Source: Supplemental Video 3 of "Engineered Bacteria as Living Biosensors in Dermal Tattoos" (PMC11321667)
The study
The authors enclose engineered E. coli sensor strains in micron-scale alginate hydrogel beads (microgels) made in a microfluidic chip, test their responses to chemical and temperature cues, and tattoo the beads into skin models.

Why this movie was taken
It is part of an assessment of microgel stability and of the enclosed bacteria over extended times, in beads that have not been tattooed. It is a single-panel brightfield timelapse at room temperature, with no fluorescent marker shown; contrast comes only from the bacteria and the gel. The beads are calcium-crosslinked alginate, about 151 µm in mean diameter, normally kept in LB medium with 20 mM calcium. The strain is probably BL21-DE3 E. coli with an IPTG-inducible GFP plasmid, but the strain table is not fully clear; no inducer is mentioned for this movie. The printed clock (h:min:s) runs from 00:00:00 to 12:00:00 over 25 frames, so about 30 min per frame if evenly spaced. Scale bar 20 µm.

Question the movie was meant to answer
What happens to the enclosed bacteria and to the microgel over 12 hours at room temperature?

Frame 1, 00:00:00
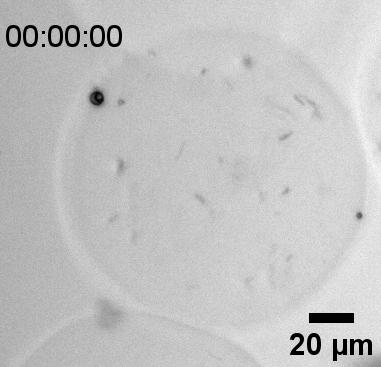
E. coli cells sit singly, or in ones and twos, inside a calcium-crosslinked alginate bead, a mesh that normally lets nutrients, oxygen and small inducers diffuse through while its pores, far smaller than a bacterium, hold the cells in place. A trapped cell can still grow, but it has to push the gel aside, and its daughters cannot swim away, so each founder should give rise to a clonal microcolony. The bead depends on calcium bridges between alginate chains; losing calcium, or enough pressure from growing colonies, could soften or break it. The next 12 hours test both sides: whether the cells survive and multiply at room temperature, where E. coli divides much more slowly than at 37 °C, and whether the gel contains them.

At the start the population is sparse. A couple of dozen or so short rods lie scattered at different depths and orientations, the blurred ones above or below focus. Several are several micrometres long, and a few near one edge lie almost end to end, probably cells in or just past division. The bead, roughly 137 µm across, has a smooth, unbroken outline and touches its neighbours. The round, very dark bodies at its rim are probably droplets or debris rather than bacteria. Viability cannot be judged from one frame.

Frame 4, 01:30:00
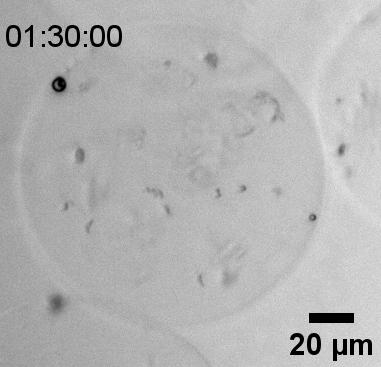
The trapped E. coli are alive and growing: founder cells are elongating and probably dividing into small clonal groups, with no obvious long lag. Near the bead's middle, a straight rod about 5-6 µm long has become a kinked, segmented chain of about 8 µm. The end-to-end cells near the edge now form a longer, curved chain, and a thin rod on the opposite side has thickened into a compact oval, probably sister cells packed side by side. Other cells have lengthened only slightly, so growth is uneven, though focus hides part of it. The bending probably arises because growing cells push on gel that resists at their tips, so the chain buckles or sisters slide alongside each other.

The cells keep their places relative to one another while the whole bead shifts and turns slightly, so they are not swimming. The bead keeps its size and smooth outline. The round rim bodies do not grow, supporting a non-bacterial identity.

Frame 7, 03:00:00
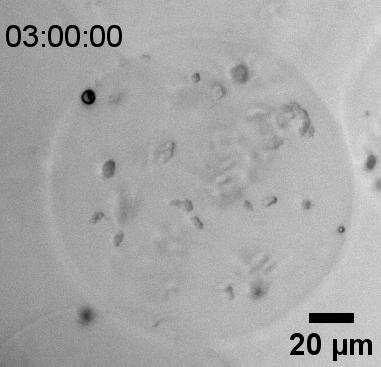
The E. coli are now multiplying as confined microcolonies, with thin rods and chains giving way to thicker, more compact clusters. The oval group near the bead's edge enlarges steadily to roughly 6 × 8 µm. If that reflects its true outline, its volume has grown about 2- to 2.5-fold, a doubling time of roughly 70-90 minutes; that fits the 77 minutes reported for E. coli in rich broth at 20 °C (PMC4057180). The central kinked chain thickens at one end, the separate rod beside it broadens, and the curved chain opposite becomes a multicellular band.

This shape change probably comes from the gel resisting elongation at the tips: growing cells buckle, and daughters pack side by side while pushing the elastic mesh outward. Some groups that seem newly formed may have come into focus rather than arisen now.

Colonies keep their relative positions as the bead drifts. Its diameter and smooth outline are essentially unchanged, so the gel is yielding locally without visible rupture. From 02:30 a thin, bent rod or chain is visible where this bead meets its neighbour. It may lie in the fluid or on the surface there rather than in the gel, and the frames do not show where it came from.

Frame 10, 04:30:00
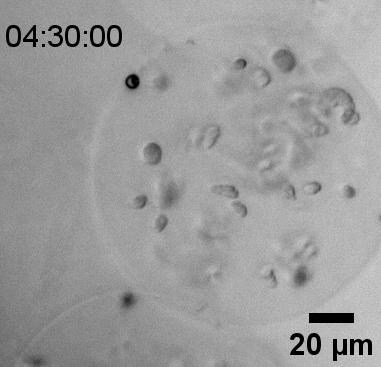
The E. coli microcolonies keep growing at an undiminished rate and are rounding into smooth, packed bodies in which single cells are hard to make out. The oval colony near the bead's edge enlarges steadily from about 6 × 8.5 to 8.5 × 10 µm, roughly 2.4-fold in estimated volume. Its doubling time is therefore still a little over an hour, so nutrients and oxygen do not yet appear limiting.

The colonies widen more than they lengthen: the kinked chain fills out into a capsule about 12 µm long, and the curved band becomes a thick crescent with a domed outer face. Probably the stretched gel presses back on every side, pushing daughters into gaps and favouring compact shapes, although colonies still carry the form of their founding chains.

Distances between colony centres barely change, so the mesh is deforming around each colony while the bead as a whole does not measurably swell. The part of its boundary still in view shows no break. The thin chain at the contact with the neighbouring bead changes its bend but does not thicken or round up as the gel-bound clones do, which suggests that gel is not confining it in the same way.

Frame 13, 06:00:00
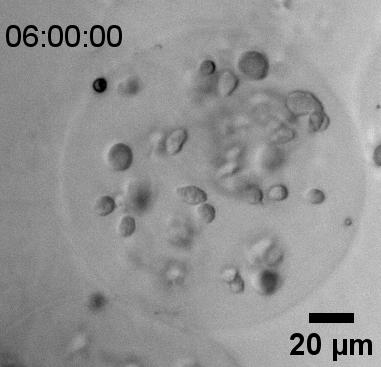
The E. coli microcolonies keep multiplying inside the gel, and most are now rounding toward spheres or ovoids. The oval colony near the bead's edge grows steadily from about 8.5 × 10 to 11 × 12.5 µm, roughly 2.1-fold in estimated volume. Its doubling time is therefore about 80-85 minutes, so there is no clear sign of starvation.

The central capsule gains mostly width, and the small colony beside it swells until the two almost touch, though their centres scarcely move; the gel between them is probably squeezed thin. The crescent's broad arm bulges into its hollow, probably because daughters fill the space that costs least to open against the stretched mesh.

Not every bacterium is held in this gel. At 05:30 a thin, kinked chain about 20 µm long lies across the outside of the bead's rim; it is absent at 05:00 and gone again by 06:00, so it is probably loose in the fluid. The chain at the contact with the neighbouring bead also reshapes and stays thin. Such long, slender chains are what unconfined growth might look like. They could have escaped from this bead or another, or never have been encapsulated; in another study, alginate beads released under 1% of a growing Lacticaseibacillus population in 12 h (PMC13298036).

The bead stays about 135 µm across, with no break in its visible outline. The colonies probably occupy only 1-2% of its volume, so local stretching or compression of the gel can accommodate them.

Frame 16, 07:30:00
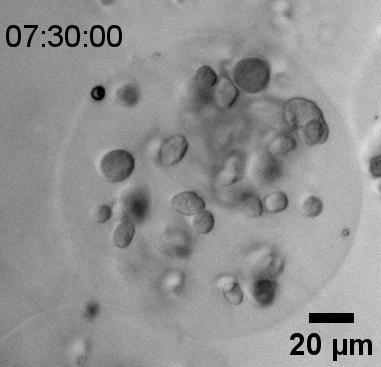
The fastest E. coli microcolonies keep multiplying, while growth begins to differ between clones. The formerly oval colony near the bead's edge swells steadily from about 11 × 12.5 to 15 µm across and becomes almost spherical. That is roughly 2-fold in estimated volume, or a doubling time near 85-90 minutes, close to its average of about 80 minutes since 01:30, so it shows no convincing slowing yet.

The large round colony near the rim gains only about 1.6- to 1.8-fold, less than in the previous interval. One small colony near the opposite edge stops growing after about 06:30 and narrows while its outline stays sharp. A changing focal section could contribute, but so could early loss of cells. Because only some clones falter, depletion of nutrients or oxygen across the whole bead is not an obvious cause.

The central capsule and its neighbour now appear to touch, while their centres stay about 10 µm apart, so they enlarge rather than migrate. The crescent's hollow also closes as its lobes thicken. The thin chain at the contact with the neighbouring bead is no longer visible by 06:30; it may have drifted off or left focus. The bead remains about 135 µm across, with no visible rupture.

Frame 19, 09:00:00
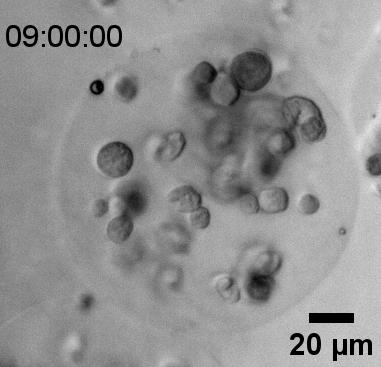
The fastest E. coli microcolonies have now slowed clearly, while some smaller clones keep expanding and others are shrinking. The round colony that doubled about every 85 minutes widens from roughly 15 to 16.3 µm, only about 1.3-fold in estimated volume, or a doubling time near 4 hours. The large round colony near the rim gains about 1.4-fold. Yet the right-hand member of a touching pair inside the bead gains nearly twofold, and an oval clone and a diamond-shaped one fill out toward circles.

The pair's left-hand member shrinks as its partner swells, and the small clone near the bead's edge keeps narrowing and turns paler. Uneven slowing argues against simple bead-wide starvation. Gel stretched around the largest colonies may resist harder, or local oxygen and nutrients may be running short; growth rate alone cannot separate these.

The central capsule and its neighbour barely enlarge and look more textured, though focus may have shifted. The crescent's hollow shows again, so its earlier closing was probably partly a focal effect, and its outer extent hardly changes. The bead stays near 135 µm with no visible rupture or escape.

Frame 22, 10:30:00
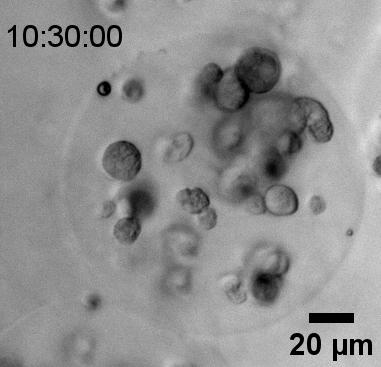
The E. coli clones are now splitting into ones that still expand and ones that have stalled or are fading. The large round colony near the rim widens from about 18 to 20 µm, roughly 1.4-fold in estimated volume, and the right-hand member of the touching pair gains about 1.5-fold and rounds up. The former fastest colony again gains only about 1.3-fold.

By contrast, the central capsule and its neighbour do not measurably enlarge, and the capsule turns grainy and lobed. A small isolated clone near the bead's edge now shrinks, loses its crisp rim and pales, as the small clone near the opposite edge did before it; both that clone and a larger oval one also pale further. Expanding clones nearby keep sharp outlines, so a focal shift alone is less likely, though clones at other depths could still drift out of focus. Stationary phase, looser packing or cell loss are all possible.

Slowing is therefore not simply a matter of colony size, as I suggested earlier: the largest clone outgrows smaller ones. Local gel stiffness or clonal physiology may contribute.

The bead remains about 135 µm across, with no visible rupture or escape.

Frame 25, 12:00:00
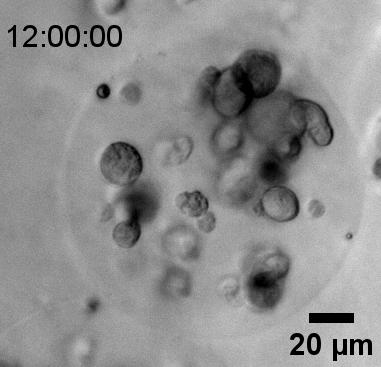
The E. coli clones end the 12 hours in different states: some still expand slowly, some have stalled, and several are fading. The right-hand clone of the touching pair is among the fastest, widening steadily from about 14.5 to 16.5 µm, or roughly 1.4- to 1.5-fold in estimated volume. The former fastest colony gains about 1.3-fold again, and the large one near the rim only about 1.2-fold, so its earlier lead has faded.

The central capsule and its neighbour do not enlarge, and the capsule becomes still grainier. The pair's left-hand clone shrinks to a small grainy remnant, perhaps squeezed or overlapped by its growing partner. Several clones with no such neighbour pressing on them also pale: the isolated one near the edge shrinks further, and one near the lower dark group almost disappears. That fits cell lysis or loss of dense contents, but brightfield cannot prove it or distinguish dormant from dead cells. These clones sit within tens of micrometres of growing ones, so bead-wide starvation remains a poor explanation.

The bead remains about 135 µm across with no visible rupture or escape: the gel has accommodated large colonies by deforming locally.

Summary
Calcium-crosslinked alginate holds E. coli in place while nutrients diffuse in, so each founder multiplies into a probably clonal microcolony that must push the gel aside. At 00:00 the bead holds scattered single rods. By 01:30 rods have lengthened into kinked chains, and by 03:00 these are thickening into clusters, probably because gel resistance makes growing cells buckle and pack side by side. From 03:00 to 07:30 the clusters become compact ovoids and spheres; E. coli colonies are also rounder in firmly crosslinked gels elsewhere (PMC12152833). The fastest measured colony doubles its estimated volume about every 70-90 minutes, then slows to about 1.3-fold per 90 minutes from 07:30 and ends near 19 µm across. From about 06:30 the clones diverge: some keep expanding, while others stall, turn grainy, shrink or pale. Colonies hold their relative positions while the whole bead drifts. The bead stays near 135 µm, so the gel yields locally around each colony.

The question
The movie answers this partly. The enclosed bacteria clearly survive and multiply at room temperature: the rods at 00:00 are clusters by 03:00 and rounded colonies by 06:00. Growth becomes uneven by 07:30 and clearly slower by 09:00 and 12:00. The microgel holds through 12 hours: its visible outline stays smooth and its diameter nearly constant, with no rupture seen. Containment is less certain. A kinked chain about 20 µm long lies across the outside of the rim at 05:30 only, and a thin chain at the contact with the neighbouring bead is visible from 02:30 to 06:00. These bacteria seem not to be confined by the gel; whether they escaped from this bead, came from another or were never encapsulated is not shown. This is also one bead at one focal plane, and part of its boundary is faint or out of view. Brightfield cannot show whether stalled colonies are alive, or whether the gel has softened or the sensor still works.

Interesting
1. Several clones shrink, pale or turn grainy while close neighbours grow. The first, a small clone near the edge, stops growing at about 06:30; from 09:00 to 12:00 at least three others fade and the central capsule becomes lobed. This could mean lysis, stationary phase or looser packing. I am fairly sure of the texture change and the paling, less sure of lost volume because clones lie at different depths and focus may have shifted. Confocal z-stacks with a live/dead stain would test it.

2. Touching colonies fare differently: the right-hand clone of one pair expands to about 16.5 µm while its partner dwindles from view. Competition, squeezing or overlap could explain this, but isolated clones fade too, so contact may not be the cause; confidence is low. Differently labelled strains imaged in 3D, with beads tracking gel strain, would help.

3. Founding geometry seems to persist. The chain near the edge at 00:00 is still a curved, sausage-like colony at 12:00, while others are spherical, and its outer extent has hardly changed since 07:30. The gel may have yielded permanently along the original path, or the clone may have stalled before it could round up. I am moderately sure of the shape, but the cause is a guess. Varying alginate stiffness and calcium would test it.

